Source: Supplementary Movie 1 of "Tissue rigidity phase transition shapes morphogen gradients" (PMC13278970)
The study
The authors use live imaging, genetics, optogenetics and modelling in early zebrafish embryos to ask whether tissue material properties and Nodal morphogen signalling are connected while meso-endoderm is being specified.

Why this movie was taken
It is part of the basic description of a transgenic embryo, Tg(mezzo:eGFP), with no stated perturbation. Single confocal view of the blastoderm, the cell mass lying above the yolk and yolk syncytial layer. On-screen labels: membrane (membrane-RFP) dark grey, nuclei (H2B-BFP) blue, sebox reporter (eGFP, a meso-endodermal marker) magenta, interstitial fluid (injected fluorescent dextran) cyan. A map computed from cell-cell contacts is overlaid in a 150–180 µm region: black lines are the connectivity network, red lines the Giant Rigid Cluster, the largest group of cells with no independent movements. The overlay may not be drawn in every frame. Printed clock 0 to 120 min; the methods give 10–15 min between live stacks. Scale bar 50 µm.

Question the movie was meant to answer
Where and when do the sebox signal and the Giant Rigid Cluster appear in the tissue, and how do their positions compare?

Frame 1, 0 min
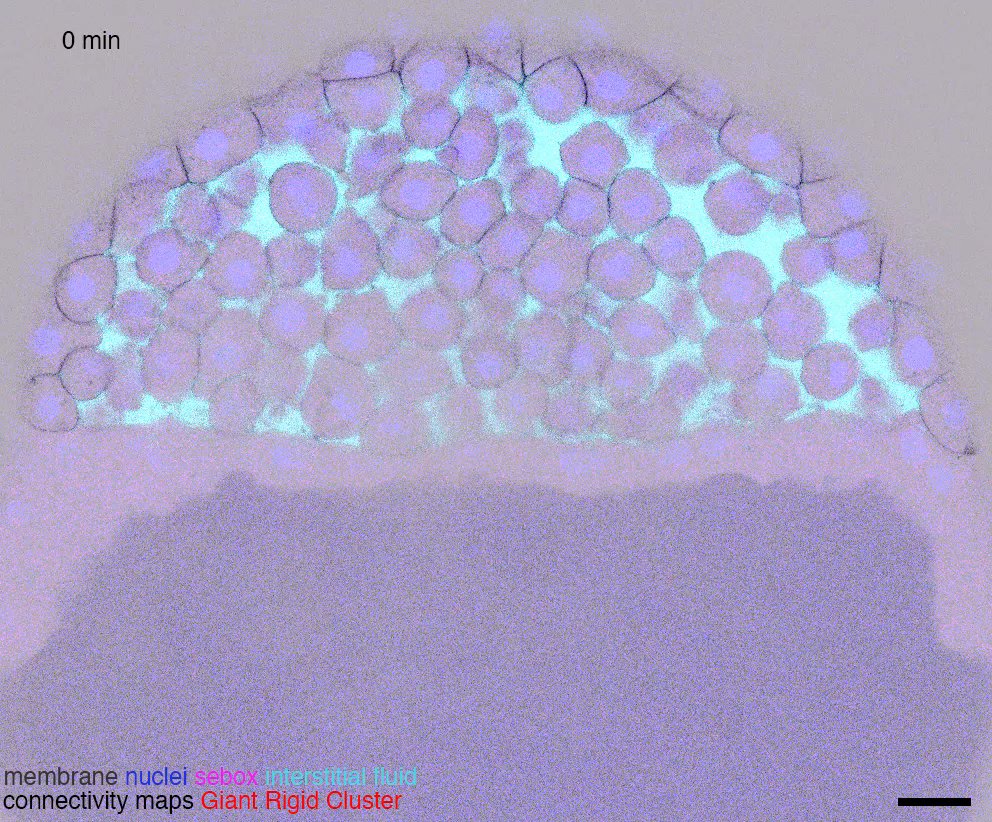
This is a zebrafish blastula in which a cap of deep cells sits beneath a thin epithelial covering, the enveloping layer, and rests on the yolk syncytial layer (YSL), a shared cytoplasm whose nuclei show faintly just above the yolk. From other work, the YSL and marginal blastoderm cells produce Nodal ligands, which travel between cells and, through Smad2, switch on meso-endodermal genes such as sebox. Deep cells adhere largely through E-cadherin, and their contacts decide whether neighbours can move independently or lock into a rigid cluster. The movie asks whether that mechanical state and Nodal-driven fate arise in the same place and time.

For now the blastoderm looks loosely packed and unspecified. Many deep cells are rounded and touch only part of their neighbours' surface, with dextran-filled fluid pooling in wide gaps, especially toward the animal side and one flank, while enveloping cells already meet at taut junctions. The nearly flat boundary with the YSL suggests that doming has not begun. No sebox reporter rises clearly above background, though eGFP needs time to be made and mature, so Nodal signalling could already be under way. No connectivity map is drawn yet, so loose packing suggests a fluid-like tissue but cannot establish it; membranes also dim with depth, hiding contacts near the YSL.

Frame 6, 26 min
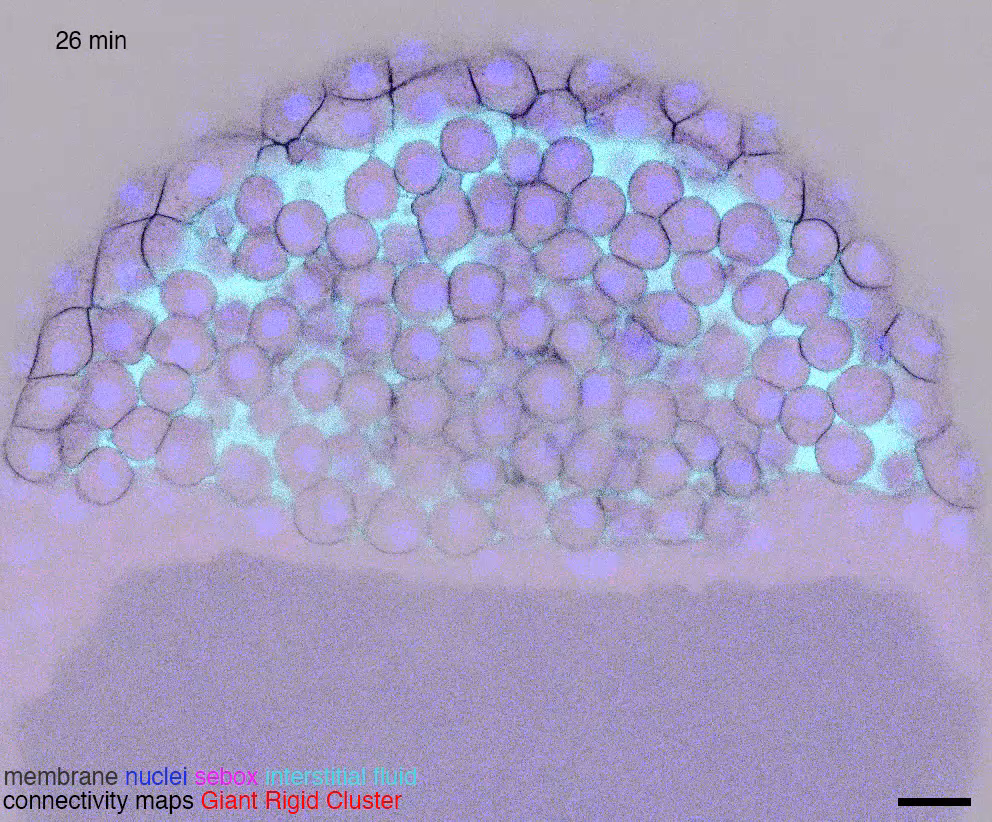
The deep cells next to the YSL have locked into a rigid cluster before any sebox reporter is detectable. At 18 min the Giant Rigid Cluster fills the lower central blastoderm with a triangulated network, while animal-side cells form open loops and chains, with fewer contacts to constrain them. From other work, small gains in connectivity can tip this tissue from floppy to rigid. Adhesion near the YSL may be higher, perhaps under early Nodal influence; crowding is an alternative, and dim deep membranes make contacts there less certain.

By 26 min the cells are smaller and more numerous, so they have probably divided. Fluid now collects mainly beneath the enveloping layer and along the flanks, while the central deep cells remain closely packed. The YSL boundary bows toward the yolk, so doming has still not started. Many cells look rounded again, but without a map here, the cluster's persistence is unknown. Because eGFP lags signalling, rigidity need not precede Nodal activity.

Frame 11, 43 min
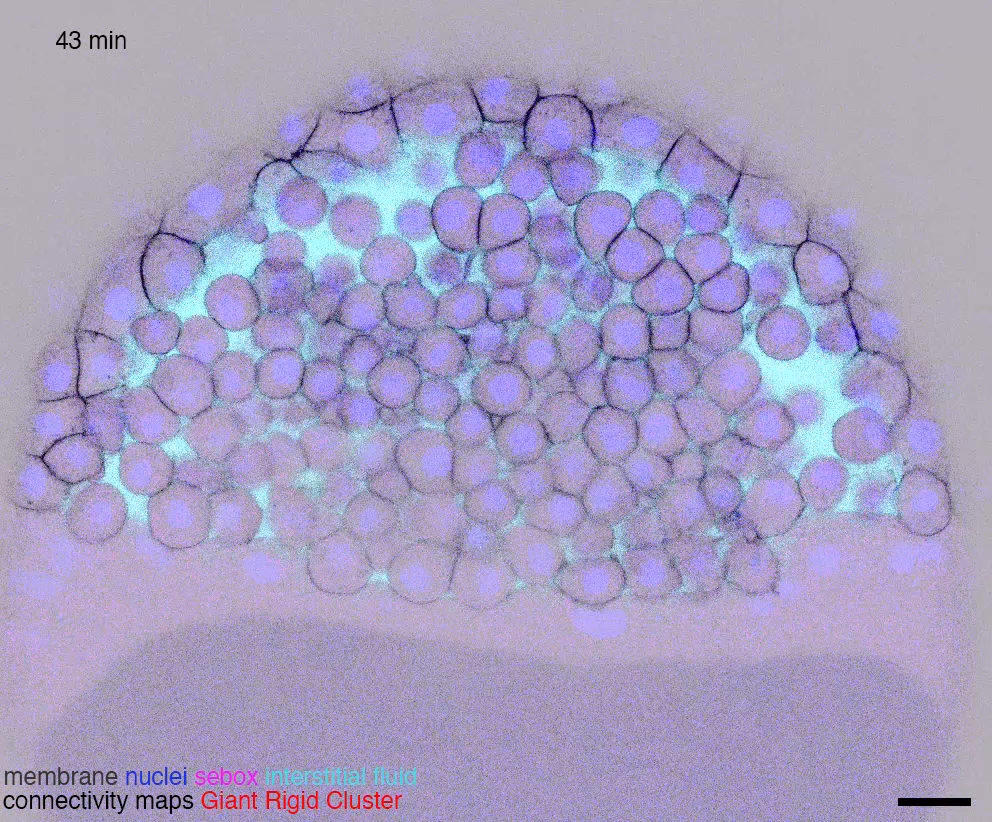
The rigid state next to the YSL has persisted: at 35 min the Giant Rigid Cluster again fills the lower central blastoderm, several cell rows deep, while animal-side cells remain in an open, under-constrained network. This answers the doubt left at 26 min, when many cells looked rounded, and makes a passing fluctuation less likely. Whether the cluster held continuously between maps is unknown.

By 43 min the deep cells are somewhat smaller and more crowded, so another round of division is probable. Some animal-side cells sit in pairs with a broad, flat shared contact, perhaps new sisters or adhering neighbours. In other work on this tissue, mitotic rounding weakens contacts, so the cluster may have to rebuild between divisions. Fluid still pools beneath the enveloping layer and along the flanks, leaving only small gaps among central cells.

The YSL boundary still bows yolkward, so doming has not begun. The sebox reporter remains undetectable, though its lag still leaves open earlier Nodal signalling.

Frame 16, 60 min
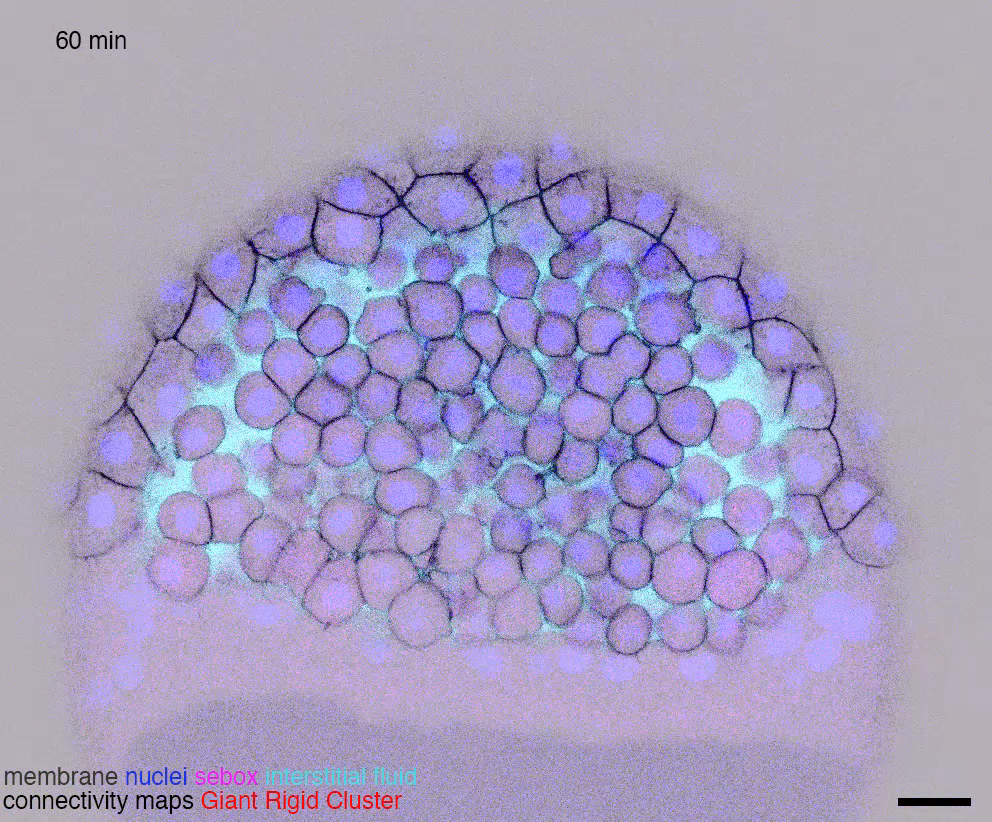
The marginal cells have begun to show their Nodal response. At 52 min a few deep cells on one flank rise slightly above any earlier level, and by 60 min about ten cells, now on both flanks, carry faint sebox reporter. The brightest reach roughly twice the yolk-side background, while animal-side cells stay near baseline. This follows the first mapped rigid cluster, although reporter lag still leaves the order of signalling and rigidity open.

The cluster itself has shrunk: at 52 min it holds a little under half of the mapped links, against about two thirds at 35 min. It lies near the YSL with an arm reaching up one side, encloses several open meshes and omits some YSL-adjacent cells. Fluid gaps have opened among these yolk-side cells and persist at 60 min, so lost contacts probably explain the patchy rigidity. Mitotic rounding can weaken contacts in this tissue (PMC8055543), but a changed optical plane could contribute. Animal-side cells form local triangles that do not join the cluster.

By 60 min the large fluid pools beneath the enveloping layer have shrunk, and several animal-side cells share broader contacts, perhaps through renewed adhesion. The blastoderm is about a tenth narrower; its YSL boundary still bows yolkward, without evident doming.

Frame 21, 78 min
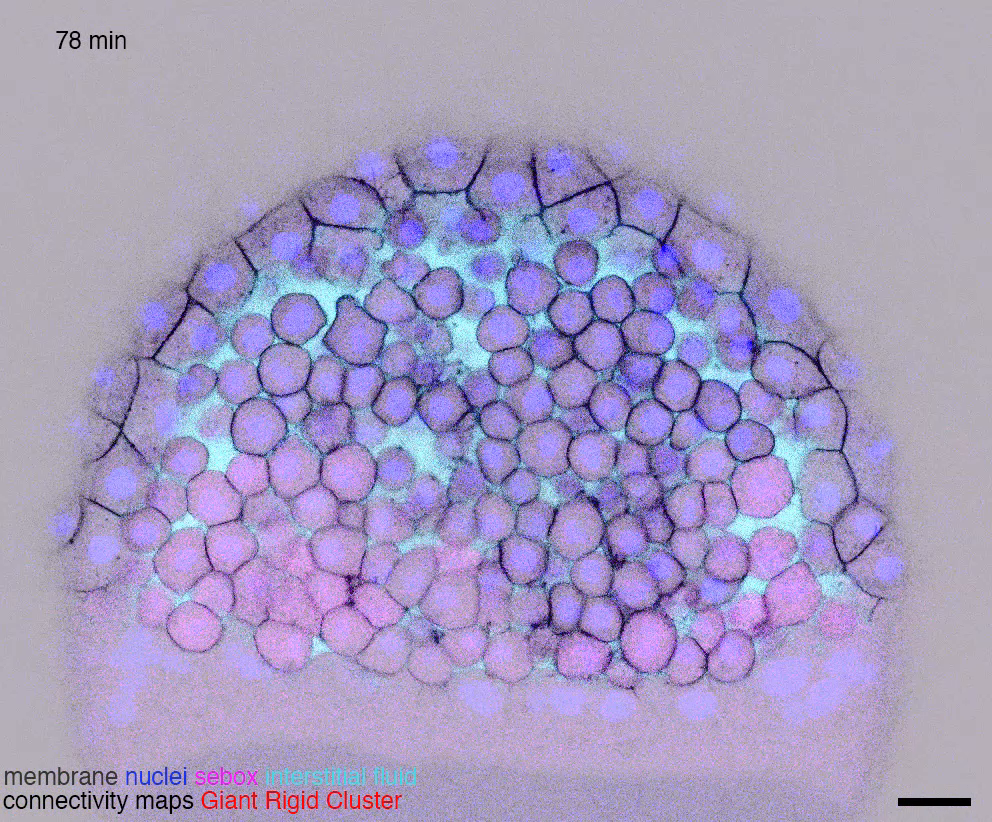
The margin's Nodal response is now unmistakable and spreading. Reporter-positive cells roughly double between 60 and 70 min, and by 78 min many deep cells near the YSL carry sebox reporter, reaching several rows up both flanks, while most animal-side cells remain near background. A yolk-side Nodal source would produce this pattern, though the movie does not show the ligand. Because eGFP accumulates with a lag, these cells probably began responding earlier.

At 70 min the Giant Rigid Cluster has recovered to about three fifths of the mapped links and occupies the yolk-side half of the region, as two lobes joined by a narrow bridge; animal-side cells are connected but excluded from it. Rigidity and fate share the yolk side, but loosely: only about a quarter of the cluster's area carries reporter above background, mostly toward its flank edges, and several of the brightest cells lie on flanks outside the mapped region. Overlap alone cannot show which drives the other.

The two ends of the tissue now change packing in opposite ways. Gaps among yolk-side cells, still wide at 70 min, are closing by 78 min, while gaps among animal-side and central cells have widened, so the closer packing seen there at 60 min was temporary. The YSL boundary still shows no doming.

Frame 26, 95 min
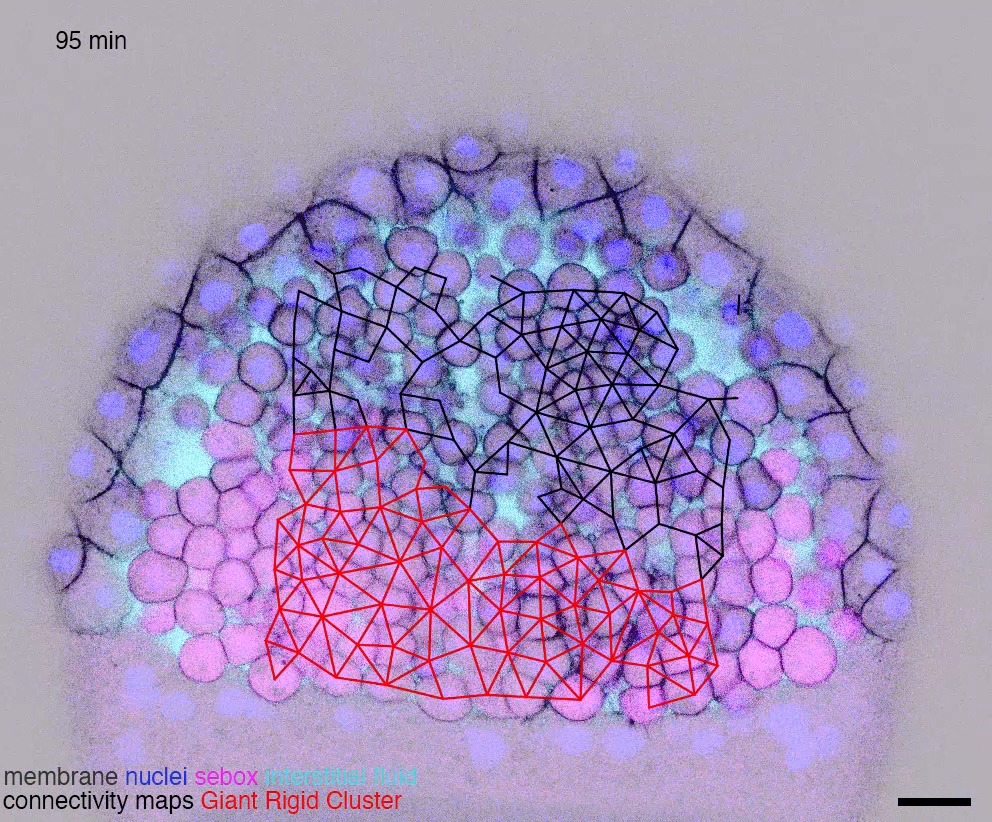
The meso-endodermal territory has strengthened and now matches the rigid territory more closely. Reporter brightens progressively in cells near the YSL through 86 and 95 min, and at 95 min it covers about four fifths of the cluster's area, against a quarter at 70 min. Continued Nodal response and accumulation of stable eGFP could both contribute. Many yolk-side cells already share broad, flattened contacts at 86 min, and the fluid gaps between them have shrunk further.

At 95 min the Giant Rigid Cluster spans the yolk-side blastoderm as one broad network, replacing the two lobes mapped at 70 min, though its share of the mapped links is no larger. From its higher side toward the centre, the cluster's edge and the reporter's edge descend together. Beyond the centre they part: reporter climbs again toward the other flank while the cluster stays low, leaving some positive cells in the network outside it. Mesoderm induction can raise connectivity in this tissue, and marginal rigidity needs Wnt11f2 (PMC8055543), which would fit a Nodal-adhesion link, but this movie does not show its direction.

Some cells in the cluster are dim, while an animal-side patch is densely triangulated yet largely reporter-poor. That patch may be locally rigid, but fluid gaps and sparser links separate it from the cluster. The YSL boundary still shows no doming.

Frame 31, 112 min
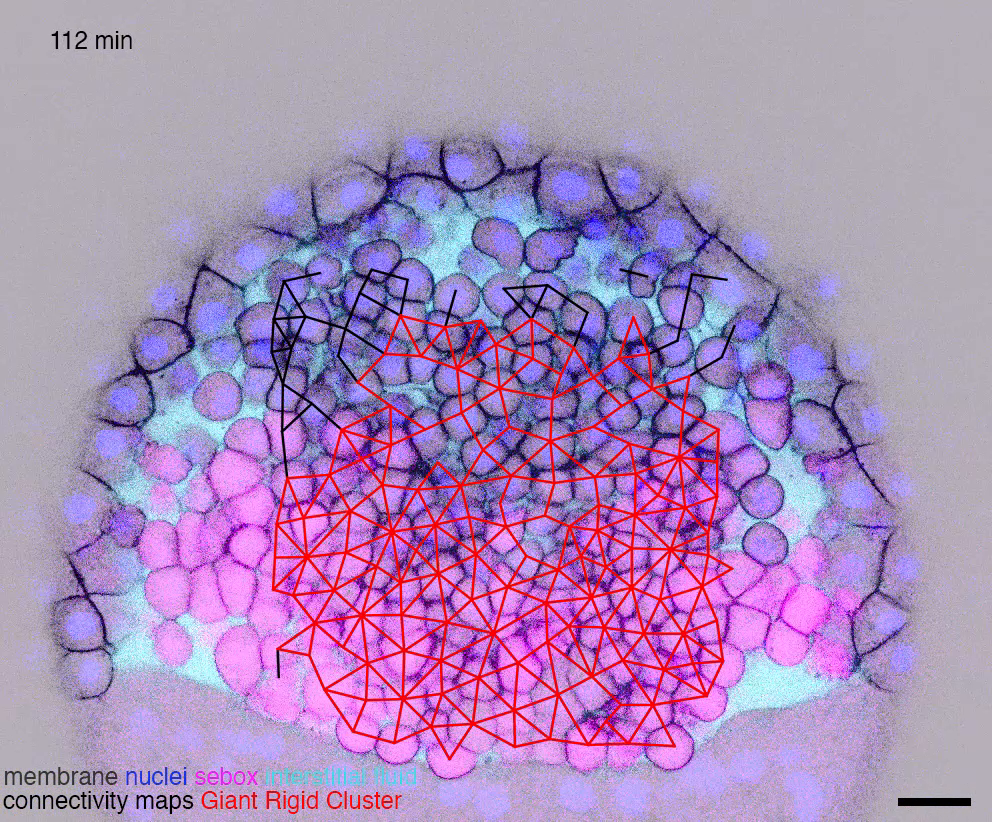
Rigidity has now spread well beyond the cells showing a Nodal response. At 112 min the Giant Rigid Cluster runs from the YSL side through most of the mapped blastoderm, taking in many reporter-poor animal-side cells, so the closer match at 95 min did not last. The dense animal-side patch was then separated by fluid gaps and sparse links; those gaps have mostly closed, and a few added contacts could join two clusters abruptly. The cluster's animal part still has more open meshes, probably leaving it nearer the rigidity threshold.

The sebox reporter keeps brightening near the YSL and on both flanks. By 103 min many positive cells are polygonal and broadly attached, while animal-side cells remain rounder, consistent with a link between Nodal response and adhesion. Reporter lag or transient packing could explain the rigid, reporter-poor region.

Fluid now collects beneath the enveloping layer and in wedges at the margin, perhaps displaced as contacts close. A few loose animal-side cells have lobed outlines, possibly blebs. The YSL boundary bows further yolkward, without doming.

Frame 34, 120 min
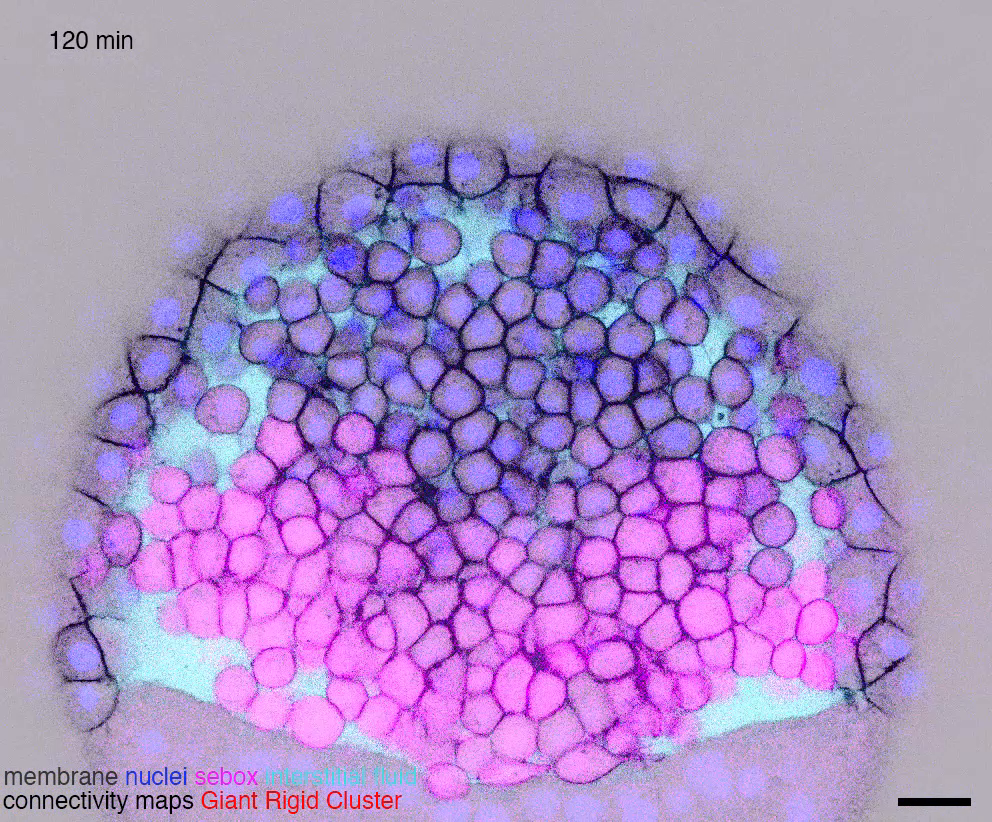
The meso-endodermal territory ends the movie as a bright, coherent domain, while its reporter-poor neighbours have become more compact too. At 120 min sebox reporter has strengthened near the YSL and climbs higher on both flanks than in the centre, forming a cup beneath the animal-side cells. That fits a response spreading from the margin and YSL, with accumulated eGFP sharpening the contrast.

Many animal-side cells now share broad, straight contacts, and the lobed outlines have gone. This makes the cluster's extension at 112 min more plausible, though no map confirms it here, and shows that close packing does not require detectable reporter. It weakens my earlier use of rounder animal-side cells as support for a Nodal–adhesion link; cell-cycle-timed adhesion or compaction could act alongside Nodal.

Fluid widens between the marginal deep cells and the YSL, especially on one flank, perhaps displaced from closing gaps. The YSL boundary still bows yolkward, so specification became visible before any doming.

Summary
In this zebrafish blastula, deep cells between the enveloping layer and yolk syncytial layer (YSL) divide, adhere and take on fate together. Cell contacts determine whether neighbours can move independently; from other work, Nodal from the YSL and margin induces meso-endoderm (PMC2873407). At 0 min the deep cells were large and loosely packed, with wide fluid gaps. They became smaller and more numerous, probably through division; nuclei in the section roughly doubled by 26 min. A Giant Rigid Cluster near the YSL held about two thirds of mapped links at 18 and 35 min. At 52 min it was patchy and held under half, as gaps opened among yolk-side cells. It was two-lobed at 70 min and one broad network at 95 min. Sebox reporter was hinted at on one flank at 52 min, faint on both at 60 min, clear near the YSL and flanks at 78 min, and much stronger by 120 min. At 112 min the cluster held about nine tenths of links, including many reporter-poor animal-side cells. By 120 min cells on both sides were compact, and fluid separated marginal deep cells from the YSL. The blastoderm deepened as the YSL boundary bowed yolkward, though a changing optical plane may contribute; no doming was evident.

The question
The movie answers this partly. Both features arise on the YSL side: the cluster is mapped there at 18 min, whereas reporter appears on the flanks by 60 min. Reporter covers about a quarter of the cluster's area at 70 min and four fifths at 95 min, when the two edges run together on one side but part on the other. At 112 min the cluster extends well beyond reporter-positive cells. The positions are therefore related, but the match is partial and temporary. Detectable reporter follows the first rigid cluster, yet eGFP lag means Nodal signalling could have begun earlier. Earlier work found that mesoderm induction raises connectivity and that marginal rigidity needs Wnt11f2 (PMC8055543). In a companion movie of this study, the example embryos lacking Nodal reception or Wnt11f2 keep more open gaps than wild type for much of the recording. Here, maps are intermittent, omit the brightest flanks and come from one optical plane in one embryo, so cause remains open.

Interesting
First, the two ends of the blastoderm do not loosen and tighten together. Yolk-side gaps are small at 43 min, widen at 52 to 70 min, when the cluster is smallest and then two-lobed, and nearly vanish by 103 min. Animal-side gaps are widest at 78 min and close mainly by 120 min. Division-timed adhesion could make rigidity pulse locally, with Nodal later stabilising yolk-side contacts. Confidence is moderate, since sampling is coarse and depth affects visibility. Faster imaging with a cell-cycle reporter, then blocking division, would test this.

Second, fluid opens into wedges between marginal deep cells and the YSL from 103 to 120 min. Closing gaps may displace it, or YSL adhesion may weaken there. The redistribution is clear in this plane, but its cause is a guess. Three-dimensional fluid volumes and local changes in adhesion could separate these explanations.

Third, two sharply focused cells on one flank stay dim among bright neighbours at 103 to 120 min, although they brighten steadily. They may respond later, have different contact histories or have arrived from elsewhere; light from neighbours could account for part of the rise. Depth is less likely to explain them than the dim cells near the central YSL, whose membranes are also faint. Lineage tracking with live Smad2 and sebox transcription reporters would test whether contact history predicts response.

